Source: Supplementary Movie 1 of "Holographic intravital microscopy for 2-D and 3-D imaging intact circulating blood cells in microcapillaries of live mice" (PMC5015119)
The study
The authors record laser holograms (532 nm) through the mesentery of living, anaesthetised BALB/c mice and compute from them how much light is delayed by cells and tissue, without any label. The microcapillaries lie in adipose tissue, which scatters light.

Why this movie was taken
It introduces the imaging and processing method. Six panels show the same field at the same moment. Top row, emulated from the holograms: bright field, phase contrast, DIC. Bottom row: raw hologram; phase delay before scattering reduction; final phase delay, after subtracting stationary signal and then the minimum phase over the sequence. Colours in the last two panels represent optical phase delay (no colour bar; redder appears to mean more delay). No dye and no stated treatment. Camera rate 1,000 Hz; the printed clock runs from 1 to 500 ms. Scale bar 10 µm.

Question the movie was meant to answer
What can be seen of circulating blood cells and surrounding tissue in each type of image, and how does the processing change the picture over time?

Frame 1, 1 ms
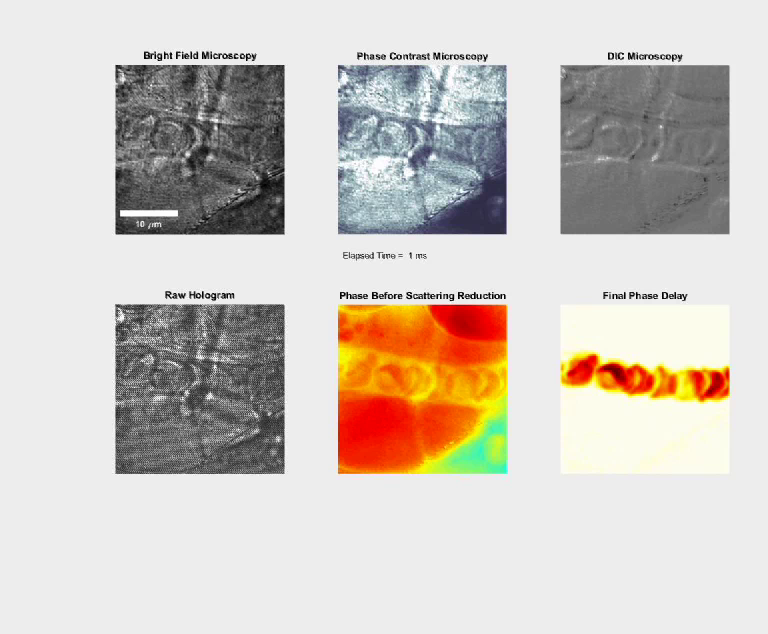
A capillary carries red blood cells in near single file between fat cells of the mouse mesentery. Plasma driven by the arteriole-to-venule pressure difference pushes the cells along. In capillaries generally, red cells lack a nucleus and have a flexible spectrin-supported membrane, so they bend to fit a tube about their own width, which keeps haemoglobin close to the wall for gas exchange.

Light is delayed by haemoglobin-rich cells relative to plasma, but also by lipid. The large, smoothly curved bodies flanking the vessel are probably adipocytes, and before correction their lipid delays light more than the blood does, leaving the red cells as faint rings and arcs. The low-delay corner probably lacks a fat cell in the light path.

At 1 ms the capillary is well filled: a train of cells spans a lumen roughly 5–6 µm wide, with some rounded, others narrow and crescent-like, consistent with tilting, folding or overlap. A paler stretch in the downstream part of the train still delays light and is bounded like a cell, so it is probably the thin centre or hollow of a red cell rather than free plasma. One frame cannot show flow, but the final panel keeps only signal that varies over the sequence, so these cells must move or change shape while the fat stays still. The coming frames test how they travel and deform.

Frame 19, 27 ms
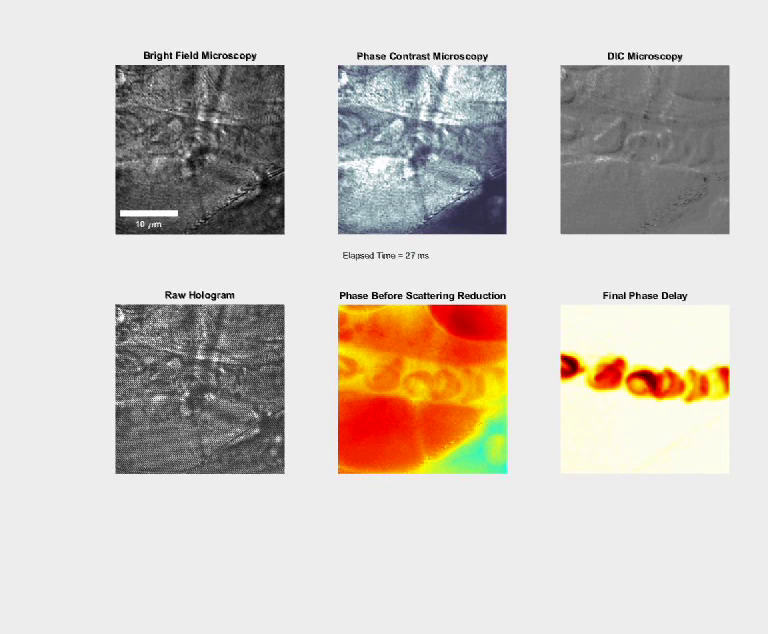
Flow now carries the red cells as one convoy: the obliquely tilted cell and the rounded one behind its leading edge each advance about 5 µm in 26 ms, roughly 0.2 mm/s, a typical capillary speed. They move fairly steadily and in step, still nearly touching, while the adipocytes stay put. The pale stretch travels with them and keeps its cell-like outline and weak delay, so it belongs to the moving cells, probably as the thin part of a cupped or tilted one. The dark, overlapping cells ahead of it have mostly left, and a new cell with a dense rim, paler centre and small pointed tip has entered upstream.

The cells largely keep their individual shapes, the oblique one retaining its shoulder and the rounded one its thick arc, whose pale centre has become clearer, perhaps through a slight tilt. This suggests that membrane elasticity and fluid forces are close to balance over this short stretch. In capillaries generally, a thin plasma film lubricates the wall and helps such cells glide past without sticking.

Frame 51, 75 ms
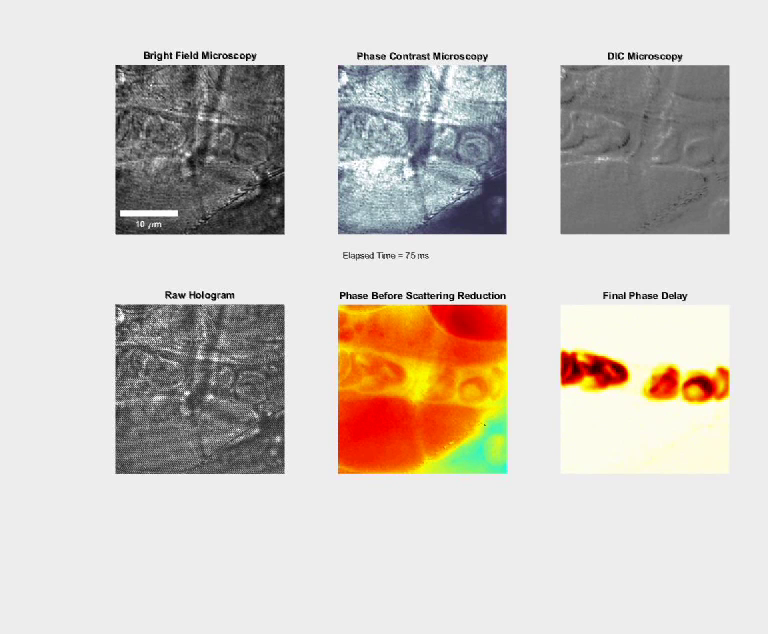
The pressure-driven train keeps moving, and its cells spread apart as they advance. The oblique and rounded cells cover about 9–10 µm in 48 ms, near 0.2 mm/s, while the front of the body behind them covers nearer 8–8.5 µm. The plasma gap between them therefore opens by about 2 µm, to roughly 2.5 µm, and a narrow cleft opens between the oblique and rounded cells. Part of this probably comes from the vessel: cells in its upstream third move at 0.17–0.18 mm/s against 0.20 farther on, as expected where the lumen narrows slightly (about 5.6 to 5.3 µm) and the same flow must pass faster. A small pointed tip on the body's front also retracts into a smooth nose. A modest extra lag, perhaps from drag on the fuller body, remains possible.

The newcomer I called a single cell is only the nose of a tapered body now at least 12 µm long. With its dense folds and pale pockets, it is probably several overlapping red cells, since a mouse red cell is only about 6 µm across. A leukocyte with red cells queued behind it remains possible.

The rounded cell's thick arc closes into a fuller ring, so it has probably turned more face-on or lost overlap with its neighbour.

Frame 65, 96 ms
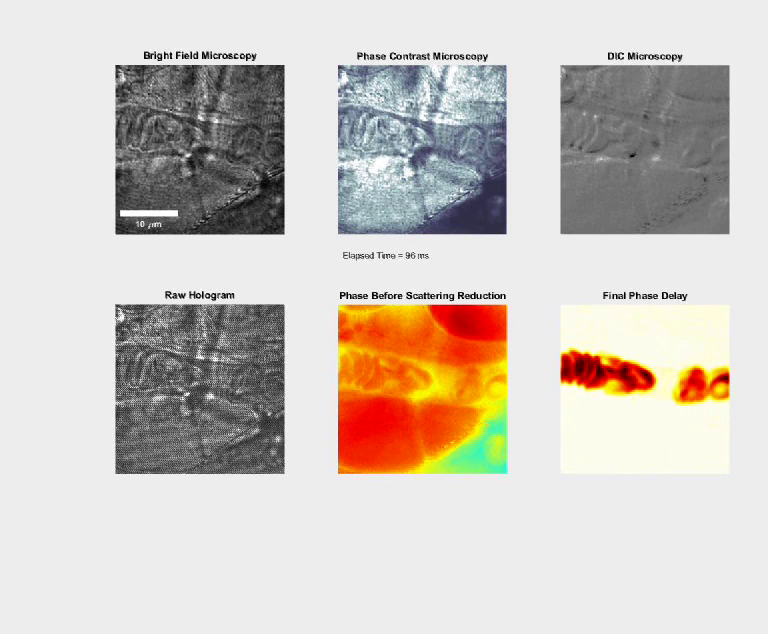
The red cells following the plasma gap now reveal themselves as a packed train, and the flow carrying them begins to quicken. As more of the tapered body enters, its rear resolves into a row of parallel, haemoglobin-dense ridges about 1.5–2 µm apart, close to the thickness of a mouse red cell. These are probably several discs stacked nearly edge-on across the lumen, or folded into one another. That weakens the single-large-cell reading for this part, though a leukocyte at the smoother nose cannot be excluded. Such queues generally form when cells catch up with a slower leader; weak rouleau-like adhesion is another possibility.

After holding near 0.20 mm/s, mid-vessel speed rises from about 80 ms to roughly 0.24 mm/s, so driving flow is probably strengthening even though the lumen is crowded. The train's nose covers about 4.7 µm in 21 ms. The oblique cell ahead, lying in the faster downstream reach, covers slightly more, and the plasma gap reaches roughly 3 µm. That cell also shows more distinct pale pockets, probably from tilting or refolding, while the rounded cell keeps its ring as it begins to leave.

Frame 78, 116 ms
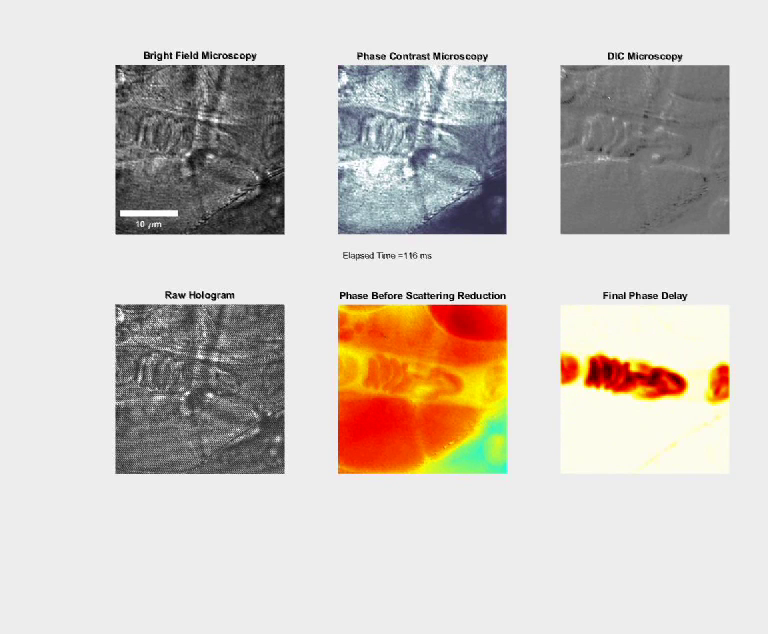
The packed red cells now pass through as a complete unit: the train's rear has entered, giving it a length of about 18 µm. At its back, four or five haemoglobin-dense ridges keep their order and close spacing while moving downstream. Their height across the vessel, about 5.5–6 µm, is near a mouse red cell's diameter and nearly fills the lumen, supporting discs stacked nearly edge-on. The leading part opens into an elongated, pale-centred loop, more like a folded or tilted red cell than a leukocyte, which would probably look more filled in.

The train's nose covers about 5.5 µm in 20 ms, roughly 0.27 mm/s and clearly faster than before. The oblique cell ahead keeps pace as it exits, so the plasma gap stays near 3.5 µm. Both speed up together, so stronger driving flow is likelier than less drag on one cell.

Another rounded cell, probably a red cell, enters about 1 µm behind the stack and follows in step, so plasma separates it from the stack.

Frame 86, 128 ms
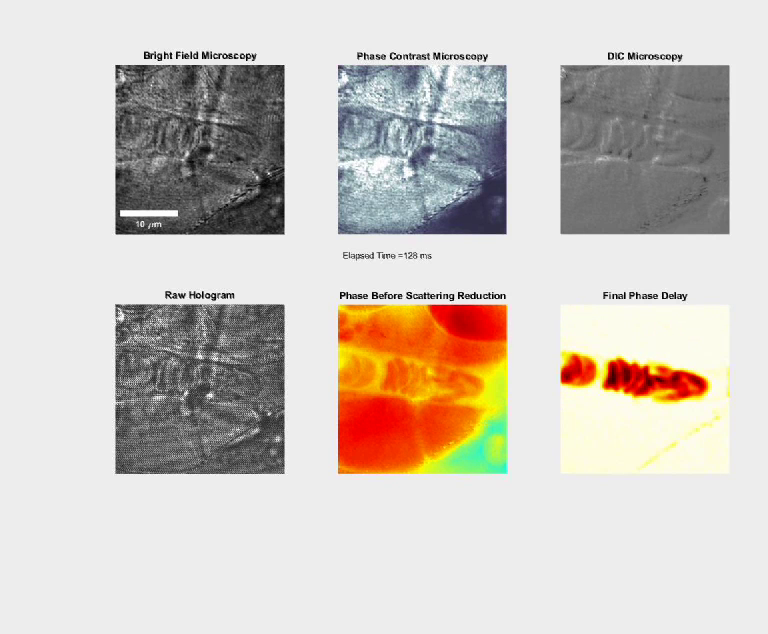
The capillary keeps carrying the stacked red cells as one intact unit, slightly faster than the pace at first entry. The train's nose advances about 3.7 µm and its rear about 3.3 µm in 12 ms, roughly 0.27–0.31 mm/s. Its length stays near 18 µm and its haemoglobin-dense ridges keep their order, so the discs neither slide past one another nor separate measurably. Close packing or weak adhesion could each hold them together; intact transit alone cannot distinguish these.

The oblique cell has all but left, with the plasma gap behind it still near 3.5 µm, which fits one flow driving both.

The follower now shows about 6 µm of its length, with a smooth front bulging downstream and a second dense arc inside. It is probably a red cell bent into a parachute-like shape, as faster flow along the capillary axis generally produces, though two overlapping cells would look similar. It remains about 1 µm behind the stack, so it is not visibly catching up.

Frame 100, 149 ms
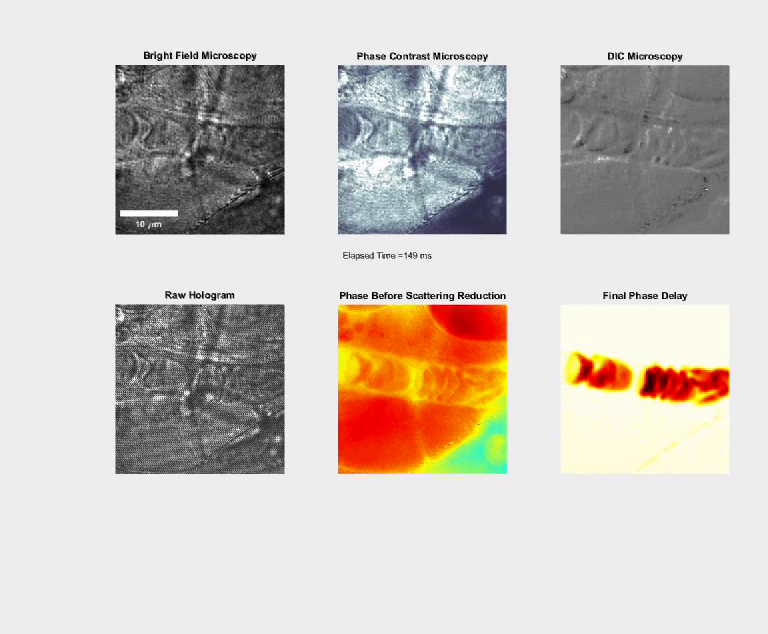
The follower is now fully in view and is probably a short train of its own, with two or more red cells travelling nose to tail. At about 11–12 µm it is nearly twice a mouse red cell's diameter, so my single-cell reading at 128 ms looks too simple. Its front is blunt and rounded. Its trailing cell is cupped, with a thin rim around a low-delay hollow facing upstream, and the bright-field view shows nested arcs bulging downstream. This is the parachute shape known from other capillaries, where faster axial flow pushes the cell's centre forward while drag near the wall holds back its rim.

Both trains advance about 6 µm in 21 ms, near 0.29 mm/s, and the plasma between them stays about 1 µm long. The slug of plasma trapped between cells moves with them, so matching speeds need no adhesion across the gap. The stack's nose leaves while its rear haemoglobin-dense ridges keep their order, showing that the discs remain packed through this stretch.

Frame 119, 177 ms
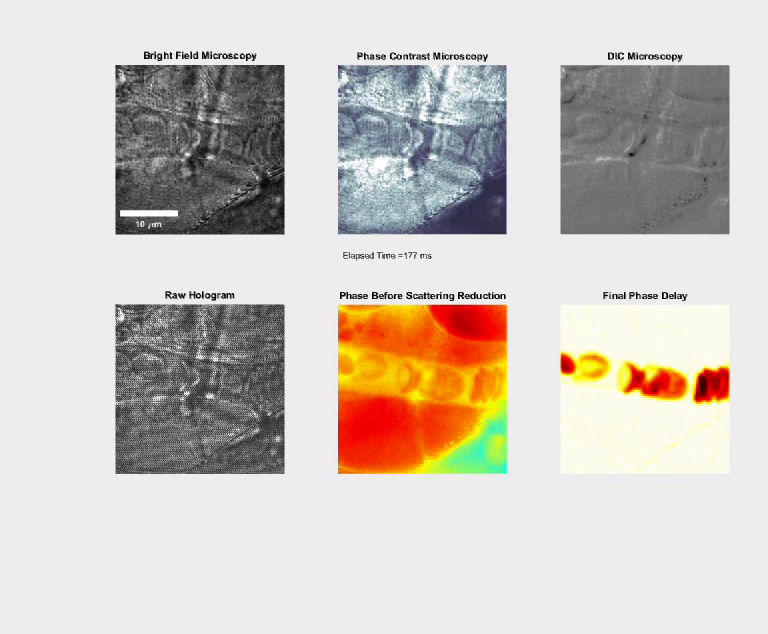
The capillary is now carrying its red cells faster still, and they remain in step: the stack and the short train behind it each advance about 9.5 µm in 28 ms, near 0.34 mm/s, up from 0.29. The roughly 1 µm plasma slug between them hardly changes, so the rise probably comes from stronger driving flow. Most of the stack has left, its last haemoglobin-dense ridges still packed. The short train keeps its 11–12 µm length and the waist between its cupped rear and rounded front, supporting two or more cells moving as a unit.

A lone oval cell about 6 µm long enters behind them, with a dense rim and paler centre. It is probably a single biconcave red cell turned nearly face-on. Light crosses only its thin dimension, which would explain its weaker delay and supports the edge-on reading of the darker stack; lower haemoglobin content is less likely. A denser cell follows close behind it.

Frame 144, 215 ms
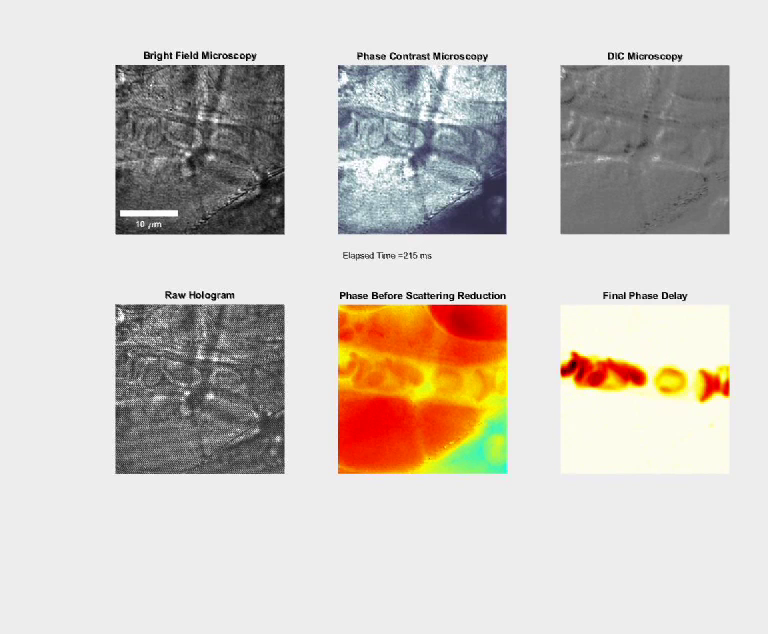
The flow reaches its fastest, a mid-vessel plateau near 0.35 mm/s, and the vessel now delivers another crowded train. The short train ahead keeps its cupped rear and waist as it follows the departed stack, so this shape has been stable through most of the visible segment. The pale oval cell advances about 13.5–14 µm in 38 ms, near 0.36 mm/s, and gains slightly on that cup: the plasma slug between them shrinks from about 2 to 1.2 µm. The oval cell leaves more clearance from the wall than its neighbours, so it may ride in the faster axial stream.

The "denser cell" I noted at 177 ms is only the nose of a body at least 15 µm long, probably several tilted, overlapping red cells. Its rear shows closely spaced, haemoglobin-dense folds. It advances about 12.5 µm, so a plasma gap of about 1 µm opens behind the oval cell. Most of this difference fits their positions, because cells in the slightly wider upstream third move more slowly than those farther along; crowding need not be the cause.

The oval cell becomes slightly rounder and keeps its pale centre, consistent with a single red cell lying nearly face-on.

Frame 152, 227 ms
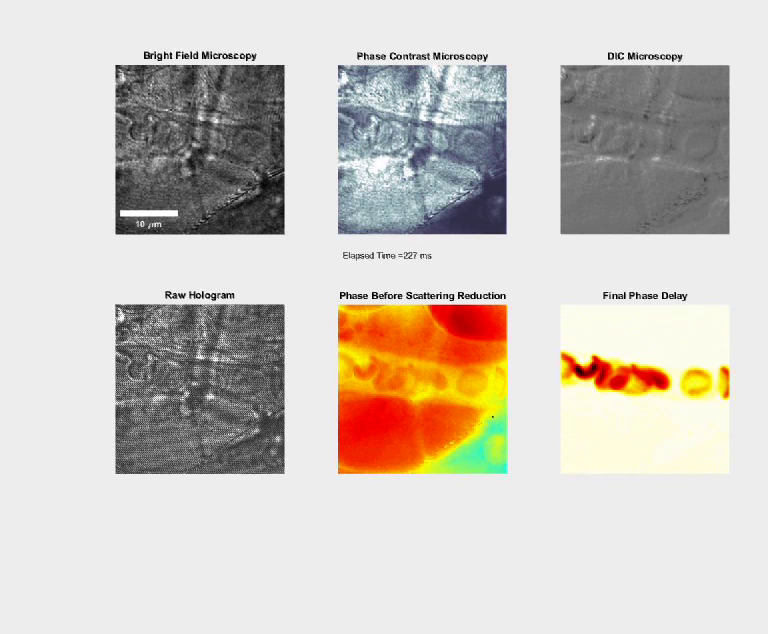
The train of crowded red cells keeps coming and proves even longer: at least 19 µm has entered, slightly exceeding the first stack. Its newest part is a zigzag of haemoglobin-dense folds, including a strongly delaying U-shaped bend. This is probably two or more red cells seen nearly edge-on, bent and overlapping so that light crosses more haemoglobin. One sharply folded cell could explain the bend but not the whole train. Its folds and nose move together about 4 µm in 12 ms, near 0.35 mm/s, without visibly rearranging, so crowding has not measurably slowed this train for its place in the vessel.

The oval cell ahead advances about 4.5 µm. The plasma gap behind it widens by only about 0.3 µm, while it closes to roughly half a micrometre from the departing cupped cell. It is therefore moving a little faster than both neighbours, probably because a lone cell with more wall clearance sits in the faster axial stream. It keeps its rounded outline and pale centre, so this has not visibly deformed it.

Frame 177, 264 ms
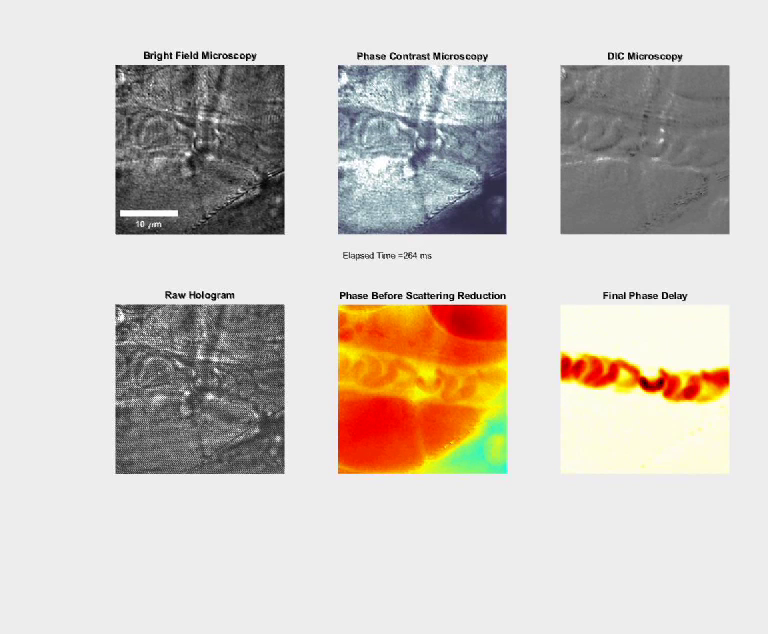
The capillary is now filled along its whole visible length by one train of red cells, because more cells keep entering before its front has left. The train is therefore at least 30 µm long, far beyond the 19 µm seen at 227 ms. The oval cell and the plasma gap ahead of it have flowed out, leaving no clear plasma break, so local haematocrit is momentarily high. Such bunching probably reflects uneven red-cell supply or a slow leader upstream.

The haemoglobin-dense U-shaped fold advances about 11.5–12 µm in 37 ms, near 0.32 mm/s, a little below the recent peak; extra drag from the crowded lumen could explain this. Its U opens toward a side wall rather than upstream, so it is probably a red cell bent edge-on, not a parachute. It keeps that shape throughout, suggesting steady loading. A thin arch over a pale hollow links it to a new stack of three or four dense ridges, probably more tilted, overlapping discs.

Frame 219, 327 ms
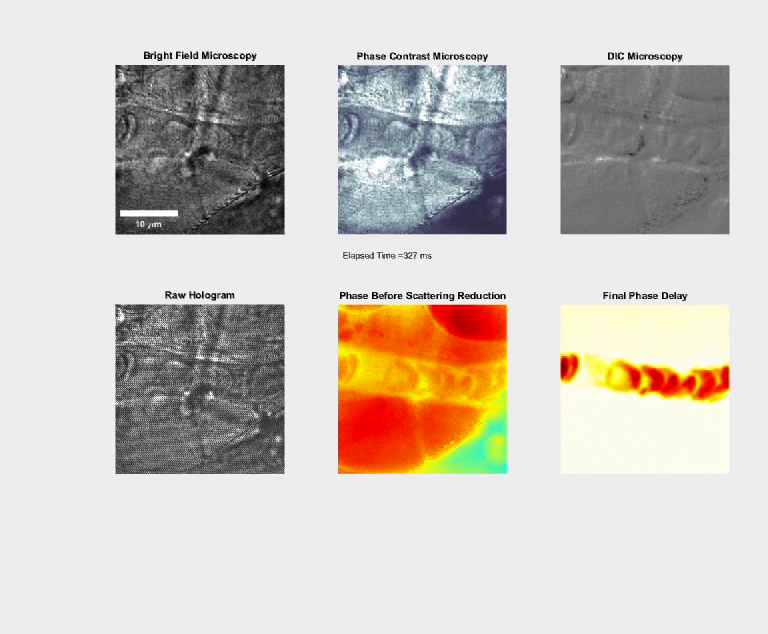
The crowding proves temporary: the long train's rear enters and a plasma-rich gap follows, so local haematocrit falls again. Adding what has left to what remains puts the train at roughly 40 µm. It still moves at about 0.30–0.32 mm/s, below the earlier 0.36 peak, so even a filled lumen has not stalled flow. The U-shaped fold has left with its bend intact.

The train's rear cells appear as dense crescents bulging downstream, ending in a rounded cell with a pale centre and thin upstream rim. These are probably nested, cup-shaped red cells, bent by faster flow along the axis, although tilted, overlapping discs could look similar.

About 5 µm behind, a compact, haemoglobin-dense newcomer enters, probably two overlapping cells or one folded cell. Weakly delaying material lies in the gap and seems to move with the blood; it could be a platelet or a thin part of a cell, but its identity is unclear. The uneven spacing supports irregular red-cell supply from upstream.

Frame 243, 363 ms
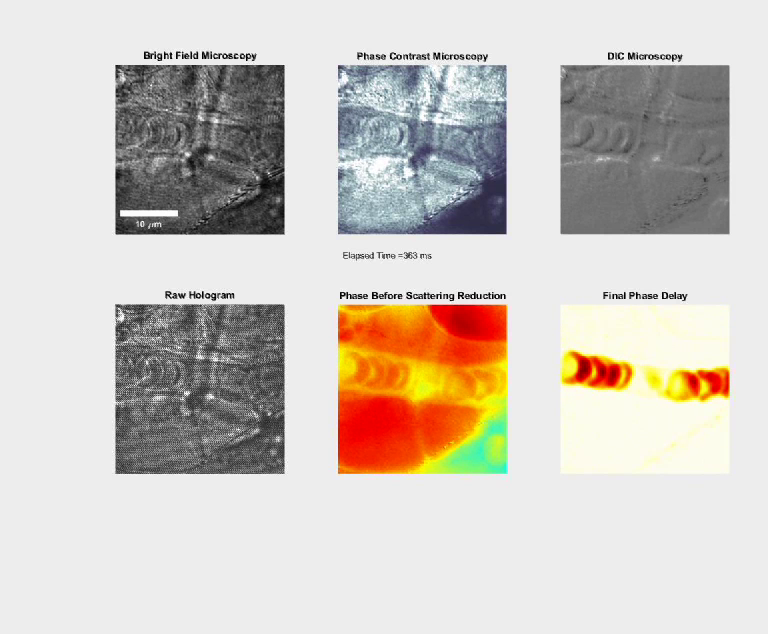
The capillary refills with red cells while flow eases: the old train's rounded rear cell advances about 10 µm in 36 ms and the new train's nose about 9.5 µm, or roughly 0.26–0.28 mm/s against 0.30–0.32 before. Both slow together, so weaker driving pressure or greater resistance elsewhere in the network is likelier than one cell sticking.

The "compact newcomer" from 327 ms was only the front of another train, now at least 12–13 µm long. Four haemoglobin-dense crescents, about 2.5 µm apart and all bulging downstream, enter in order and keep their spacing, followed by a pale-centred cell. The matching nested arcs in phase contrast and DIC support a file of cup-shaped red cells, though tilted, overlapping discs remain possible.

The plasma gap stays near 5–5.5 µm, and the weakly delaying material within it travels just behind the rounded cell. It therefore belongs to the blood rather than the wall; a platelet or thin cell fragment is possible, but its identity remains open.

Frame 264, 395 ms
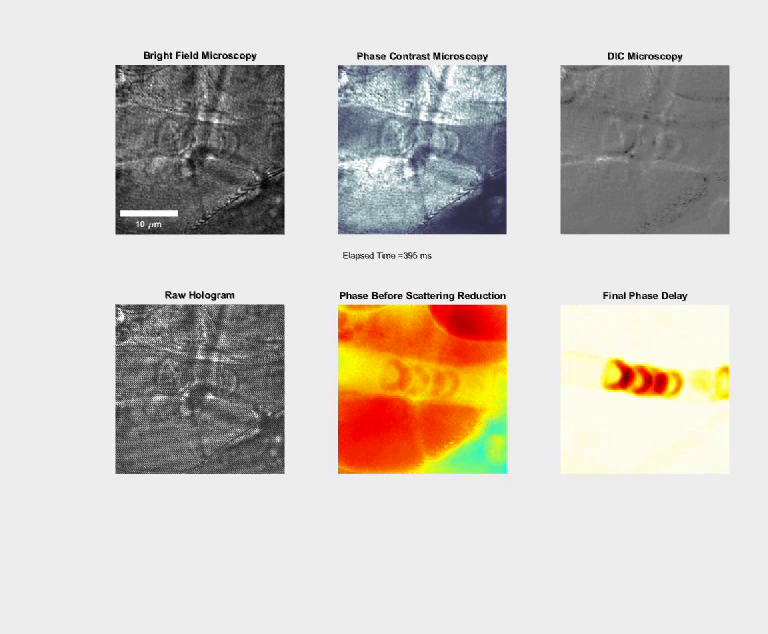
The capillary delivers this train whole, then runs almost cell-free behind it: the last red cell has entered, followed by at least 7 µm without a red cell, so local haematocrit drops again. The faint band there fills the lumen between its walls and is probably the plasma column. The easing noted at 363 ms continues gently: train and rounded cell ahead still advance about 8.5–9 µm in 32 ms, near 0.27 mm/s, but they do so while moving into the faster, slightly narrower reach. At a fixed mid-vessel position speed falls from about 0.27 to 0.25 mm/s.

The completed train is about 14 µm long. Its trailing cell flares around a pale hollow facing upstream, while its dense crescents keep their order, which strengthens the reading of nested, parachute-shaped red cells. Crescent spacing has grown to about 3 µm and pale slits are clearer. Part of that stretch is expected because the front cells accelerate first; the rest probably reflects loosening or tilting, so rigid adhesion looks less likely.

The weakly delaying body, about 3–4 µm across, still travels just behind the rounded cell. A platelet or small aggregate remains possible.

